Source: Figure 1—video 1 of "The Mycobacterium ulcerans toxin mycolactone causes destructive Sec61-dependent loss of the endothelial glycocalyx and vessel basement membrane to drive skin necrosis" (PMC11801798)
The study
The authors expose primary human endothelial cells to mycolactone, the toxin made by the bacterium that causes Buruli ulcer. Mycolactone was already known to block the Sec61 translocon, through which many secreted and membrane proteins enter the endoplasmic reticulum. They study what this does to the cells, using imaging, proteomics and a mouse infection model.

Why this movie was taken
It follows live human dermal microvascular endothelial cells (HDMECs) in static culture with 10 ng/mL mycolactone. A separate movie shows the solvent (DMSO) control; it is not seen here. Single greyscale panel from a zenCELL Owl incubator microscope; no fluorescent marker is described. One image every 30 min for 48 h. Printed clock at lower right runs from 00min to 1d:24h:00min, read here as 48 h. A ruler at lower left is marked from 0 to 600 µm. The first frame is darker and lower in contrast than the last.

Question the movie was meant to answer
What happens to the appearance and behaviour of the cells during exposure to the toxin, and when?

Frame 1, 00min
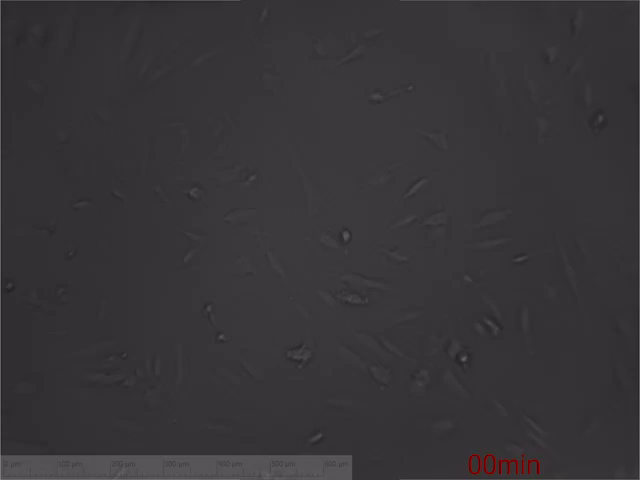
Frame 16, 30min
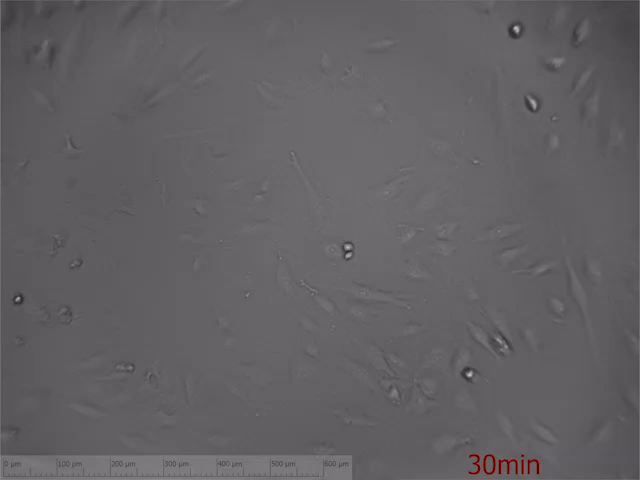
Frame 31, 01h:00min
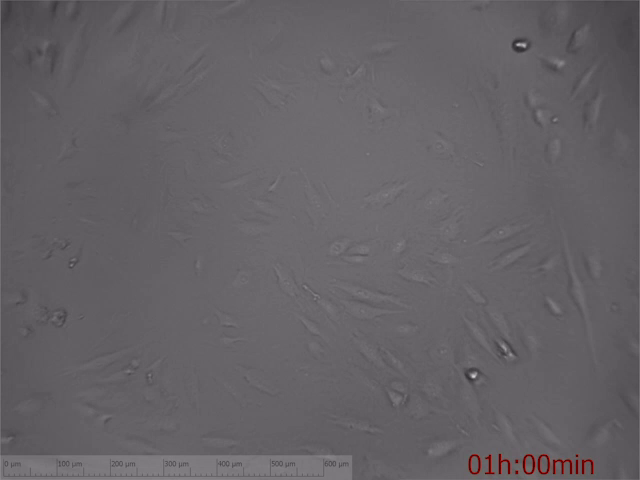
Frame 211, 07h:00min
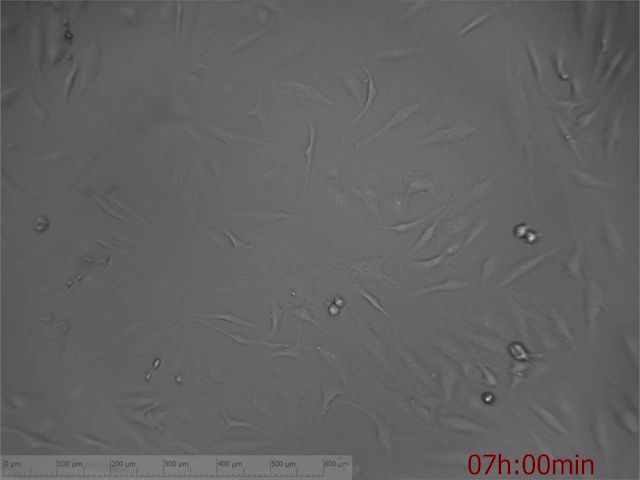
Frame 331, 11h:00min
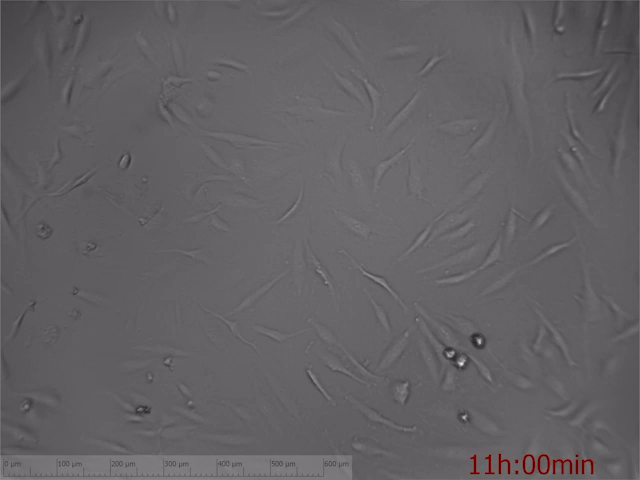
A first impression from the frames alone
The timing of the last visible mitoses (about 10.5 h) fits a block before S phase better than a late G2 block. Seen: clear doublets recur from 30 min to about 10.5 h and none as clear follows (per my notes), while most cells stay attached for many hours afterwards. Inference: if cells had stalled at G2/M soon after exposure, doublets should have stopped within a few hours. Ten hours of continued mitoses is about what is expected if cells already in S or G2 complete the cycle while G1 cells no longer enter it. The last mitosis would then time the block, and adhesion loss comes later. My summary leaned on cells past G2, which explains only the first hours. A delayed block, by slow depletion of a Sec61-dependent growth-factor receptor, could give the same cut-off. The solvent movie reportedly divides until 46.5 h.

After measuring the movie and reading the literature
Toxin-treated vessel cells nearly stop dividing after 11 hours
Blood-vessel cells given the Buruli ulcer toxin keep dividing for about 11 hours (26 of 27 counted divisions fall in that time) and then almost stop, many hours before most of them detach; where in the cell cycle they halt cannot be seen in these movies.

Dermal microvascular endothelial cells given mycolactone do not stop dividing at once. For about eleven hours flat cells round up, split into tight pairs and spread again, at least as often as in solvent. Then division almost ceases, while most cells remain attached. What decides the reader's interpretation, cell-cycle phase at toxin addition, cannot be tested here.

In a blind, shuffled scoring, all 13 clear toxin doublets fall by 10.5 h, against 4 of 11 by 11 h in solvent. With mitosis-like single roundings included, 26 of 27 toxin events fall by 11 h, against 15 of 37 in solvent. Doublets pasted into toxin frames were still found at 81-97% up to 40 h and 65% after, so debris does not hide a continuing rate. Two results go against a clean cut-off: a clear division at 16.5-17.5 h, and a rate that may decline from 8 h. Thirteen ambiguous late objects were left uncounted; counting them all still leaves a large fall.

The delay repeats. In HUVEC scratch movies, 26 of 29 toxin divisions fall by 11.75 h and, on laminin-511, 30 of 34 by 12.75 h; solvent HUVECs gave 11 of 22 by 11.25 h. A few divisions follow in each toxin movie. The paper reports that laminin-511 rescues adhesion, and Figure 1H shows detachment rising only after about 20 h, so the division stop is probably not a consequence of detachment; that is inference from one laminin movie.

An immediate block in G2 or mitosis is excluded: 24 toxin events lie between 3 and 11 h, and round cells do not accumulate. Exhaustion of cells already in S or G2 fits the timing. A G2 block beginning only at 9-10 h would look the same. The argument from timing is consistent but not decisive. What favours a block before S phase is earlier work: a 2015 endothelial paper states that mycolactone arrests cells in G0/G1, and the source cites George et al. 1999 for arrest. I put a pre-S block at about 0.65.

In the text and figures I opened, the source neither counts nor times divisions; Figure 8 and its supplements 1-3 were not opened. The arrest is known; its timing in living primary endothelium is a modest addition. Limits: one field per condition, one scorer, 30- or 15-min sampling, only the brightest scratch candidates, and an unknown interval between toxin addition and the first image. An EdU pulse at toxin addition, following labelled and unlabelled cells to mitosis, would decide.

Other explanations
1. Delayed G2 block starting around 9-10 h, after depletion of some protein. For: same cut-off; elongation starts near 8 h. Against: reported G0/G1 arrest. About 0.2.
2. Delayed G1 block, for example by loss of a growth-factor receptor. A form of the main reading; timing cannot exclude it; included in the 0.65.
3. Immediate G2 or M block: 24 of 27 toxin events lie between 3 and 11 h and rounded cells do not accumulate. Below 0.03.
4. General sickness or failure to round up. For: elongation is under way, and rounding without division would be missed. Against: most cells stay attached, and the drop also occurs on laminin-511 (one movie). About 0.1.
5. Detection artefact from crowding: 81-97% recovery up to 40 h. About 0.01.
6. Contact inhibition or medium exhaustion: DMSO wells still divide. About 0.01.

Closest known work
Nearest opened: PMC4504485 (passages) states, citing earlier work, that mycolactone causes G0/G1 arrest and growth inhibition, and shows dermal microvascular endothelial cells viable at 24-48 h. Same toxin, arrest and cell type; it lacks live timing of the last mitoses. Left as new: the roughly 11-h delay in living primary endothelium.
PMC11801798 (source, passages): cites George et al. 1999 for arrest; that paper was not opened.
PMC3610637 (passages): L929 counts at 0, 24, 48 and 72 h, proliferation inhibited; no phase or hour-scale timing.
PMC5852046 (passages): Sec61 block and ATF4-driven death; no cell-cycle passage found.
Searches found no paper timing the last mitoses; they cover open titles and abstracts only.

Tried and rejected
Frame duplication, splicing and brightness. Crowding hiding late doublets, tested by pasted doublets. Late doublet-like objects at 14.5, 23.5, 24, 25.5, 26, 28, 32, 40.5, 43 and 45.5 h were magnified; none is a clear flat-round-two-cells sequence, though the 24 and 28 h objects are not fully excluded. The 16.5 h object proved a real division. Raw peak counts were unusable because detached cells rise. Lower-ranked late scratch candidates were scored for videos 1 and 2, adding one toxin and four DMSO divisions. I scored alone, after seeing whole fields, and movie contrast differs, so blinding is imperfect.

